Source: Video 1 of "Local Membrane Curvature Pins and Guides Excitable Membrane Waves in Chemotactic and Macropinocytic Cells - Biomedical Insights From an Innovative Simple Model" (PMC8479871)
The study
The authors map PIP3 signalling over the entire plasma membrane of single Dictyostelium discoideum cells (AX-2) and compare it with cell shape and substrate contact. Cells are starved, then treated with latrunculin A (blocks actin polymerization) and caffeine (blocks cAMP secretion), so they do not crawl or deform.

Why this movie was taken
It is one of a few example-cell movies; which example is inferred from file order. The cell expresses the EGFP-tagged PH domain of Akt/PKB, which binds PIP3; brighter green means more reporter at the membrane. Spinning-disc confocal stacks were converted into a triangular surface mesh (about 0.3 µm² per triangle) and flattened as one equal-area Mollweide map. Top of the map is the top of the cell, bottom is the centre of the substrate-facing (ventral) membrane; left and right edges are the same line on the cell. The border of the adhered area is not drawn. Stacks are 10 s apart; the clock runs 0.0 to 29.8 min. No scale bar; plain glass or polyethylenimine-coated glass is not stated.

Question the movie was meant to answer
How is the PIP3 signal distributed over the whole membrane, and does this distribution change with time?

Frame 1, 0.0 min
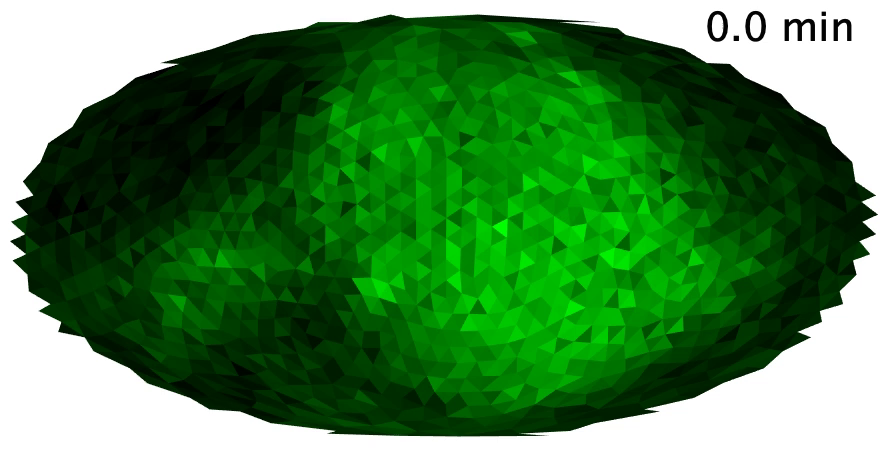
The membrane of this single Dictyostelium cell is already polarised for PIP3, although actin polymerization is blocked and no chemoattractant gradient is described. PI3-kinase, driven by active Ras, makes PIP3 from PIP2 on the inner leaflet, and PTEN converts it back. In other work on these cells, PTEN leaves PIP3-rich membrane, and this mutual exclusion gives domains with fairly sharp borders that can start and travel as excitable waves. In a crawling cell such domains promote actin-driven protrusion; here latrunculin removes that output and caffeine suppresses cAMP signalling between cells, leaving the lipid circuit itself to be watched over the whole surface.

The Akt/PKB PH-domain reporter now marks one broad PIP3 domain, covering much of one flank from the upper cell to well down toward the substrate-facing membrane and strongest around and just below the equator. A fainter patch lies on the neighbouring flank, below the equator and separated by a dimmer gap, while the opposite side binds little reporter. The patch could be a new domain, a fading one or an arm of the main one; one time point cannot say. Triangle-to-triangle speckle is probably sampling noise rather than lipid microdomains. Whether the large domain is stationary or a passing wave is the question the next frames can answer.

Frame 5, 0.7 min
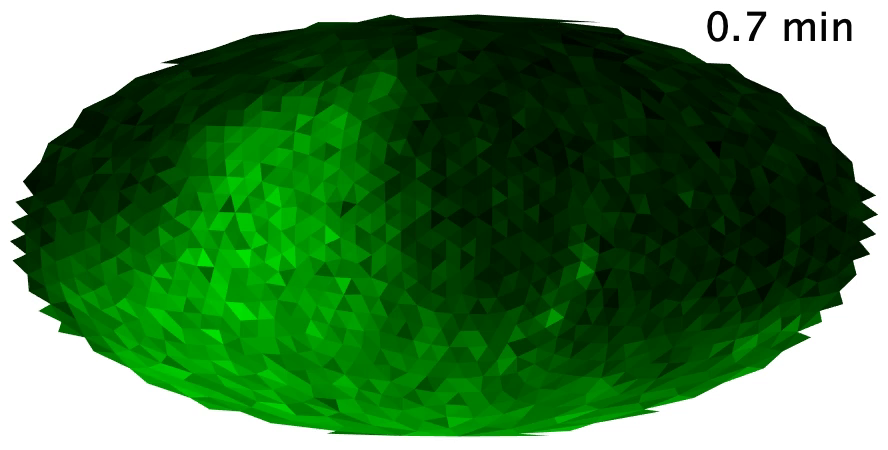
The PIP3 domain travels: over about 40 s it leaves the flank it first occupied, advances around the cell onto the neighbouring flank, and spreads down into the substrate-facing membrane. Its leading side pushes forward unevenly, while the old flank loses most of its PH-domain reporter between 0.3 and 0.7 min, keeping only two compact spots below the equator. The initially dim ventral membrane brightens most steeply from 0.5 min, and the signal along the lower margin is one continuous domain around the ventral centre.

Rigid rotation of the cell fits poorly, because the domain changes shape as its front and back move differently. More likely, PI3-kinase makes new PIP3 at the front while PTEN returns and removes it behind; PTEN is not imaged, and whether the cleared membrane is refractory remains untested. Actin polymerization is evidently not required. The faint separate patch faded within the first 10 s, before the main domain reached that area, so it was probably a short-lived or dying domain.

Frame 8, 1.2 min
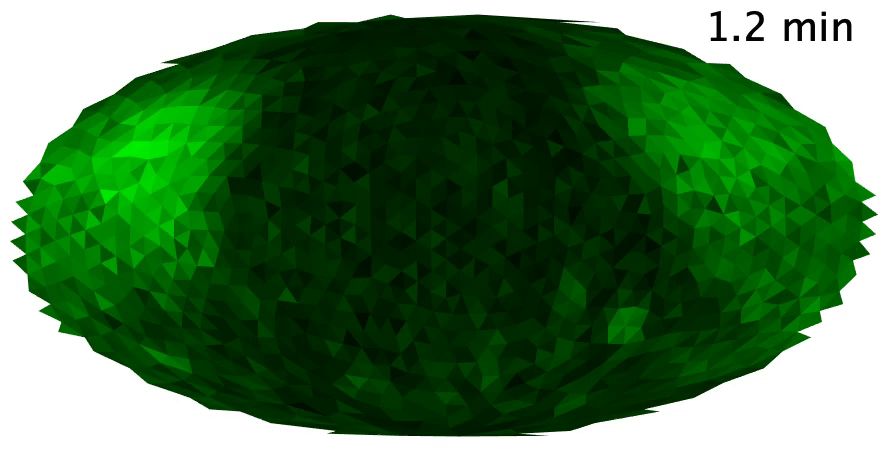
The PIP3 domain continues around the cell, then leaves the substrate-facing membrane and climbs, so this wave can turn and is not tied to a fixed circuit. By 1.0 min it straddles the map's seam, where both edges are the same membrane. By 1.2 min it forms one broad band around that side, strongest above the equator, while the ventral membrane, bright until 0.8 min and fading at 1.0 min, has lost most of its PH-domain reporter.

In the last 10 s the domain widens both ways on the upper cell: forward toward its original flank, and backward over membrane that had dimmed between 0.8 and 1.0 min. This backward spread suggests any refractory period there is short or incomplete, perhaps because PTEN had not fully re-established the low-PIP3 state. Upward spread with ventral loss probably reflects local PIP3 synthesis and degradation; contact might influence ventral clearing, but that is untested. Below the equator the compact spots, one bright and one fainter, stay on the same part of the cleared flank, apparently uncoupled from the wave.

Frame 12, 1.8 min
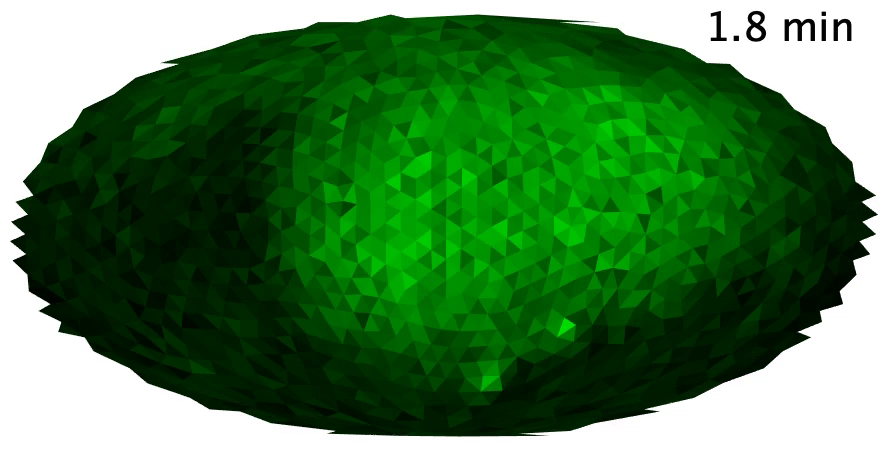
The PIP3 wave re-enters the flank it first occupied, so that membrane becomes excitable again within about a minute of clearing. The front advances fastest on the upper cell between 1.2 and 1.3 min, then the PH-domain reporter fills the lower flank by 1.7 min. On the seam side the equatorial membrane has lost most of its reporter by 1.5 min and the upper membrane follows by 1.8 min, leaving one broad domain. The backward-spreading arm has also collapsed, so one direction of travel prevails.

The front edge is fairly sharp and the upper rear more graded, as expected if self-amplifying PIP3 synthesis ignites quickly and PTEN-dependent removal follows more gradually; neither enzyme is imaged. The domain extends downward, but the ventral centre stays dim, so this pass differs from the earlier one that filled it; partial refractoriness or a different wave path could explain this.

Two compact spots now lie along the domain's lower edge, one nearer the ventral membrane. Their arrangement changes between 1.5 and 1.7 min, so at least one has moved relative to the other or been replaced. Their identity is uncertain; vesicles close beneath the membrane are one possibility.

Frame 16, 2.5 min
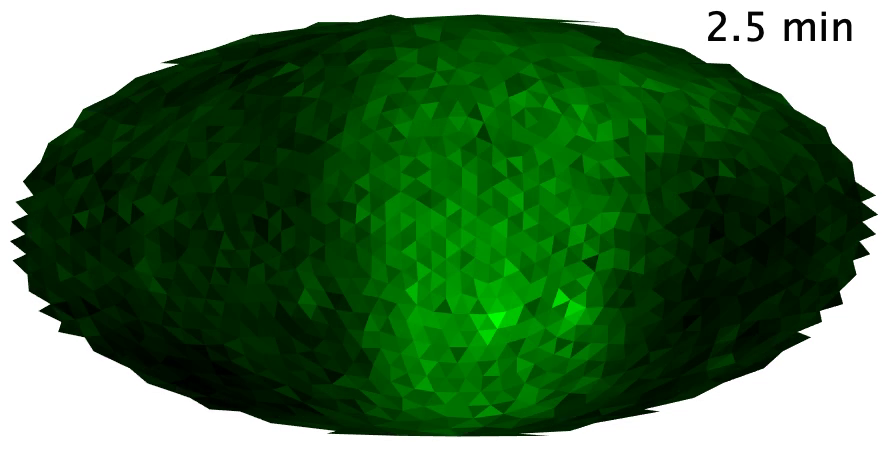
The PIP3 wave stalls over its first flank. Its front gains a little more membrane by 2.0 min, then that newly occupied membrane loses its PH-domain reporter, mostly within 10 s, while the rear also clears. By 2.5 min one narrower domain remains, bounded by low-PIP3 membrane on both sides and running from the dimmer upper cell into the substrate-facing membrane.

PIP3 removal has probably overtaken synthesis at the former front, letting PTEN close in from both sides. Incomplete recovery of the membrane ahead, or falling Ras/PI3-kinase activity, could cause this. The renewed ventral spread, clearest from 2.3 min, shows that low ventral PIP3 was not a lasting block.

The two compact spots now lie inside the domain. Their shared up-and-down shifts suggest some cell movement or map misalignment, so the brief upper seam-side brightening at 2.2 min is not safely a new wave.

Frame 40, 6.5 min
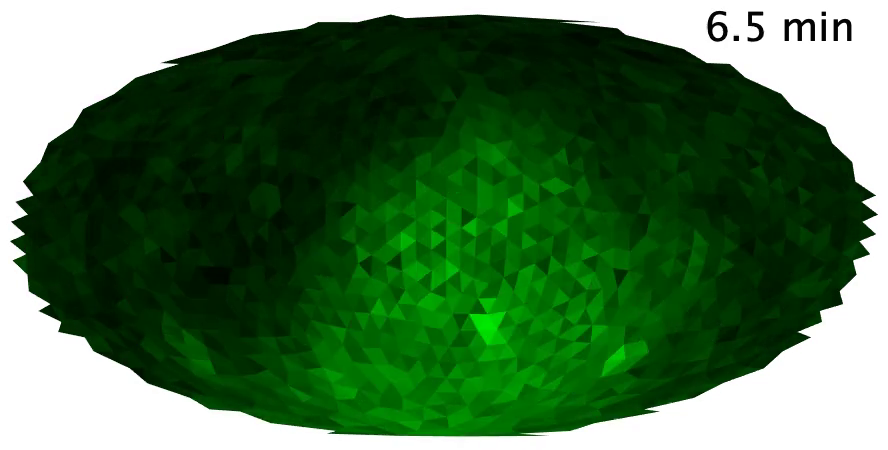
The cell carries one dominant PIP3 wave that restarts almost at once after its stall and then makes two circuits. By 2.8 min the PH-domain reporter has spread from the first flank onto the neighbouring flank and the ventral membrane; it crosses the seam at 3.2 to 3.5 min and refills the first flank by 4.0 min. The second circuit runs the same way, from first flank to neighbouring flank, across the seam around 5.3 to 5.8 min, and back by 6.5 min. Each point on the equator is revisited about every 2.3 min. The flank behind the wave loses nearly all its reporter, then refills, which favours repeated PIP3 synthesis and removal by a still-excitable lipid circuit.

Its height varies: the upper cell is strongly occupied at 4.3 min, whereas by 6.5 min the domain sits lower and fills the ventral membrane. At 5.5 min an upper patch appears ahead of the front and merges with it by 5.8 min; it may be a new ignition or an arm over the cell top.

The compact spots persist in cleared membrane and separate abruptly between 5.3 and 5.5 min. Map misalignment alone therefore cannot explain their movements; mobile vesicles beneath the membrane remain plausible.

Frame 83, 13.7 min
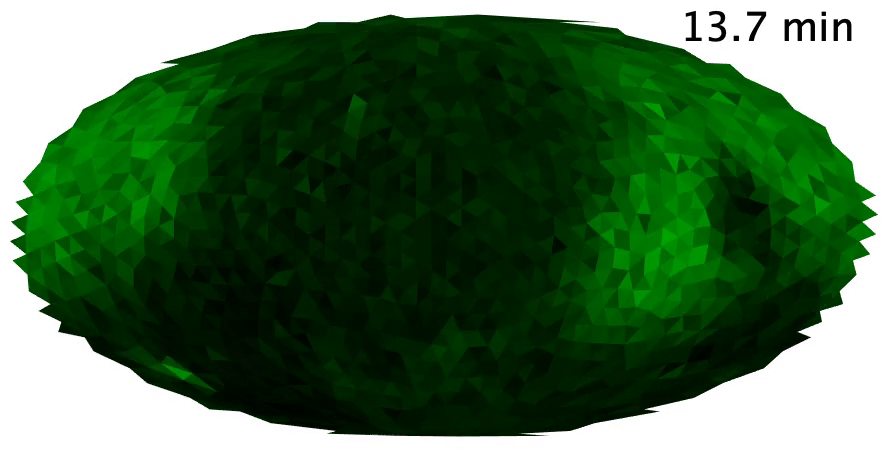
The PIP3 circuit is still excitable after nearly 14 min without actin polymerization, but its regular circulation now breaks down. From 6.5 min the wave keeps the same sense and again fills its first flank around 6.7, 9.2 and 11.2 min. It then floods the ventral membrane by 11.8 min and gathers on the neighbouring flank near the seam by 12.3 min. Instead of crossing the seam, it climbs, backs up along that flank, and by 13.2 min lies over the cell top while the lower cell is dark. By 13.7 min it descends the far flank and seam side. In a model of these cells, fronts take the path that has rested longest (PMC11079865), which could favour such a turn over the top. This direct passage makes the earlier "arm over the cell top" more plausible.

The descending PH-domain signal curls around a small PIP3-poor pocket. Incomplete recovery is possible, but neighbouring seam membrane, active at about the same time as the pocket or slightly later, is occupied now, so recent history alone is a weak explanation.

Domain brightness is about a quarter lower than in the first minutes, most of it lost early, so bleaching is possible. Compact spots persist in cleared membrane, apparently independent of the wave.

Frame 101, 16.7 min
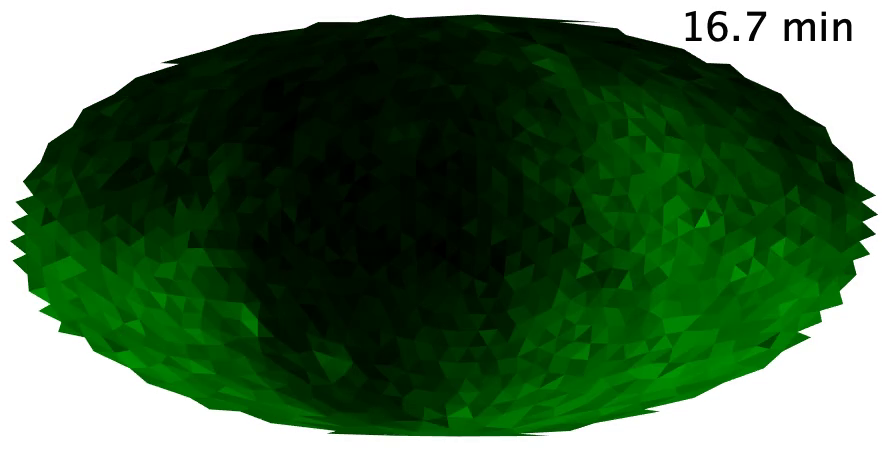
The PIP3 wave has reversed its sense of circulation. After descending from the cell top it lingers on the seam side until about 14.3 min, then moves onto the neighbouring flank by 14.8 min, over the first flank by 15.8 min, and back to the seam side and ventral membrane by 16.7 min. That is one tilted circuit, opposite to all circuits before 12 min. A compact spot on the lower membrane near the seam stays almost in place while the wave turns, so rotation or flipping of the cell does not explain it. The lipid circuit therefore has no fixed handedness; probably the passage over the top left recently active, poorly excitable membrane on one side and rested membrane on the other.

The pattern at 16.7 min broadly repeats that at 14.7 min, so the circuit takes a little over 2 min in either sense. The wave again uses both poles, arching over the upper cell at 15.7 min.

The domain is compact and bright at 15.2 min but dimmer at 14.7 min and broader and dimmer at 16.7 min. Recovery between these rules out simple bleaching; a limited reporter pool or PI3-kinase activity spread over more membrane could explain it.

The PIP3-poor pocket had filled by 14.2 min, so its block was temporary. Compact spots still outlast the passing wave in cleared membrane.

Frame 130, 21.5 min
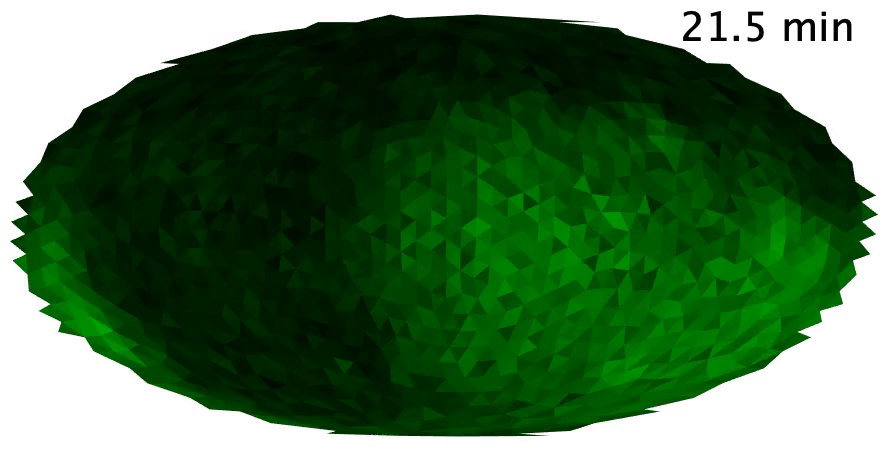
The PIP3 circuit is still generating waves after more than 21 min, keeping its new sense of travel, and it now shows how a domain can split and become one again. The wave makes nearly two circuits. It fills the ventral membrane at 16.8 min, crosses the first flank at 18.2 to 18.5 min and reaches the seam side at 19.0 min. It then crosses the seam at 19.3 min, lingers on the neighbouring flank until about 20.3 min, and regains the first flank by 21.2 min. These circuits take about 2.4 and 2.7 min, so the pace is not fixed.

At 20.5 min the domain dims and curls around a PIP3-poor pocket, with a stronger lower arm and a faint arm over the upper cell. By 20.8 min the PH-domain reporter marks two patches. The forward patch then intensifies while the trailing one disappears by 21.2 min. The pocket may reflect incomplete recovery, and the losing patch was probably cut off by PTEN-dependent removal or competition for a limited component.

The single domain is compact and bright at 21.2 min, then broader and dimmer at 21.5 min, consistent with a limited reporter or activator pool. The compact spots are not clear in membrane cleared after 19.0 min, so they may be transient.

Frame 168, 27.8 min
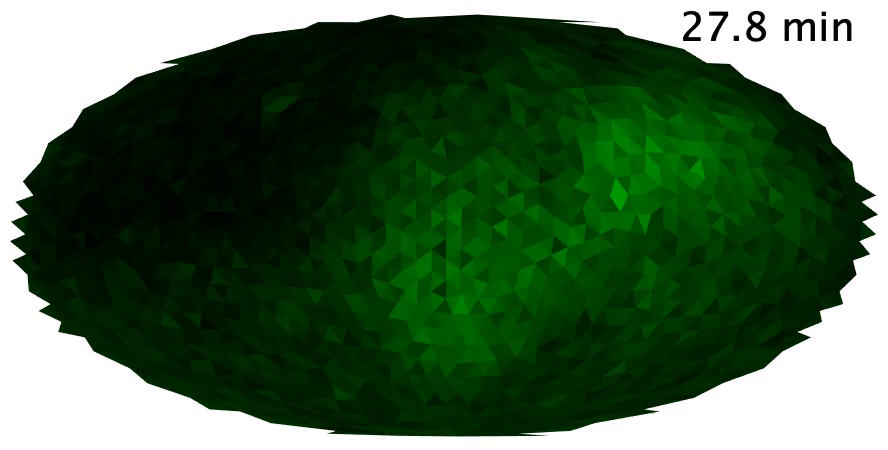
The lipid circuit still drives a PIP3 wave near 28 min, with the sense of travel it adopted after 14 min, but the wave is slower and dimmer. The first circuit here takes about 3.5 min: after crossing the seam the domain spreads over the upper cell at 22.8 to 23.3 min, drops onto the neighbouring flank by 23.7 min and fills the ventral membrane by 24.3 min before regaining the first flank near 25.0 min. In the second, from 25.3 to 27.8 min, the domain crosses the seam, passes over the neighbouring flank and regains most of the first flank, taking about 2.5 to 3 min. The detour over the top makes its path longer, but slower recovery is also possible. Domain brightness is roughly a third below the start, which bleaching could explain without weaker signalling.

Travel remains uneven. PH-domain reporter rapidly fills the flank beyond the seam between 26.0 and 26.3 min. The upper front then pauses while the domain extends upward and into the ventral membrane, curling around a PIP3-poor pocket at 26.8 min. By 27.8 min the domain has dimmed into upper-leading and lower-trailing concentrations joined by a weaker bridge; whether it will split is unresolved.

The bright compact domain at 26.3 min and dimmer broad one at 27.2 min again fit a limited reporter or activator pool. Faint compact spots reappear in cleared membrane, although their continuity with earlier spots is unknown.

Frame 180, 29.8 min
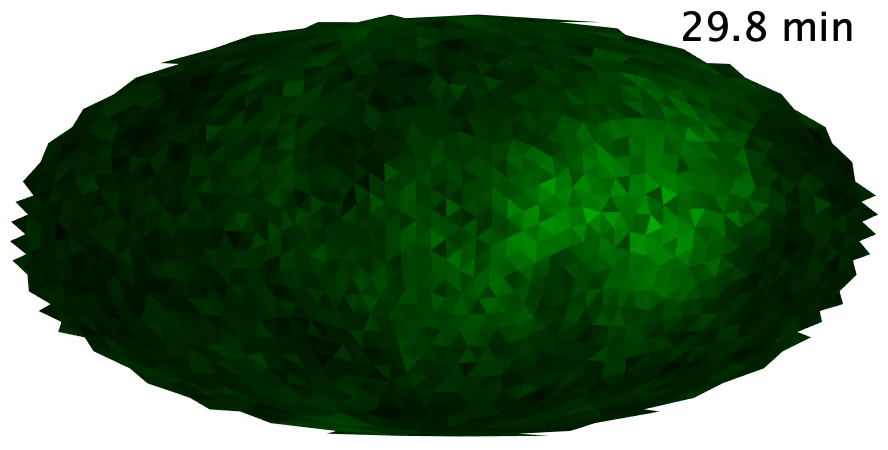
The PIP3 wave completes another circuit and is still running when the recording ends. The split hinted at 27.8 min does not last. By 28.2 min the lower trailing concentration has faded to a weak band, and a single dominant domain lies on the lower flank and seam. It crosses the seam by 28.8 min, broadens over the next flank by 29.2 min, and returns as one compact domain by 29.8 min, about 2 min after it left. This circuit is quicker than the two before it on that flank, although other positions were revisited only after about 2.5 to 2.8 min. Over the whole recording the median revisit time lengthens from about 2.3 min before 12.5 min to about 2.8 min after 14.5 min, so circulation has slowed on average but irregularly.

The PIP3-poor pockets now look different from what I proposed. At 28.2 min the pocket sits where PH-domain reporter had been strong at 27.8 min, and at 29.5 min a curved domain surrounds membrane that was partly occupied at 29.2 min. Some pockets therefore form by PIP3 removal inside a broad domain, not only where recovery is incomplete. The leading arm then wins while the trailing one clears, probably because fresh membrane favours PIP3 synthesis, though competition for a limited component remains possible.

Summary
PIP3 forms a self-organised travelling domain on this *Dictyostelium* cell, without actin polymerization. In other work under latrunculin and caffeine, Ras waves drive PI3-kinase to make PIP3, PTEN removes it, and cells lacking either enzyme show no PIP3 waves (PMC6432713). Only the PH-domain reporter is seen here, so these enzyme roles are inferred.

At 0.0 min one broad domain covers a flank. It travels over the neighbouring flank by 0.7 min, across the seam, and back by 1.8 min, then stalls briefly and narrows by 2.5 min. It restarts by 2.8 min, and until about 12 min it makes roughly five circuits in one sense. At 12.3 min it stops short of the seam, climbs over the cell top at 13.2 min and descends the far side. From about 14.3 min it circulates in the opposite sense, for more than five further circuits, until the recording ends at 29.8 min. Paths vary, filling the ventral membrane at 6.5, 11.8 and 24.3 min and crossing the upper cell at 13.3, 15.7 and 23 min. The domain splits and resolves around 20.5 to 21.2 min.

Revisit times are irregular, mostly 2 to 3.5 min, with a median near 2.3 min before 12.5 min and 2.8 min after 14.5 min. Domain brightness falls by about a third over the recording, which may be bleaching.

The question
The movie answers both parts clearly for this cell. PIP3 is polarised, usually into one dominant domain with low-PIP3 membrane elsewhere, and the domain moves over the whole surface, including ventral and upper membrane. Frames at 0.0, 0.7 and 1.8 min show the first circuit, 4.3 to 6.5 min another, 12.3 to 15.2 min the reversal by way of the cell top, and 29.8 min persistence. Distribution also changes in area, brightness and continuity, with brief splitting at 20.8 min. The movie cannot say whether substrate contact guides the waves, because the adhered border is not drawn. Nor is this cell necessarily typical: of the two other example cells, one shows mostly brief, separate patches rather than continuous circulation.

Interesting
First, the wave reverses handedness after passing over the cell top. A nearby compact spot stays almost in place, so cell rotation is an unlikely cause. In a model of these cells the front follows membrane that has rested longest (PMC11079865); that could explain the turn. The reversal is secure, its cause uncertain; map local recovery time ahead of the front in many cells, with the contact border drawn.

Second, compact domains tend to be bright and broad ones dim (15.2 versus 16.7 min; 21.2 versus 21.5 min). Over the whole movie this inverse relation is only moderate, while total membrane signal varies less than domain area. A limited reporter or activator pool could cause this; measure cytosolic reporter too and vary its expression.

Third, PIP3-poor pockets open inside broad domains (28.2, 29.5 min), and some membrane is activated twice within one pass (around 19.5 to 20.3 and 22.2 to 23.8 min). Local PIP3 removal followed by re-ignition could explain both. The pattern is fairly secure, the mechanism uncertain; image PTEN and active Ras simultaneously and reduce PTEN partially, since complete loss abolishes PIP3 waves.

Fourth, compact spots (1.8, 6.5 min) outlast waves in cleared membrane and move independently. They may be PIP3-bearing vesicles or endocytic structures beneath the membrane. Confidence is low; inspect the original stacks and co-image endosomal and plasma-membrane markers.

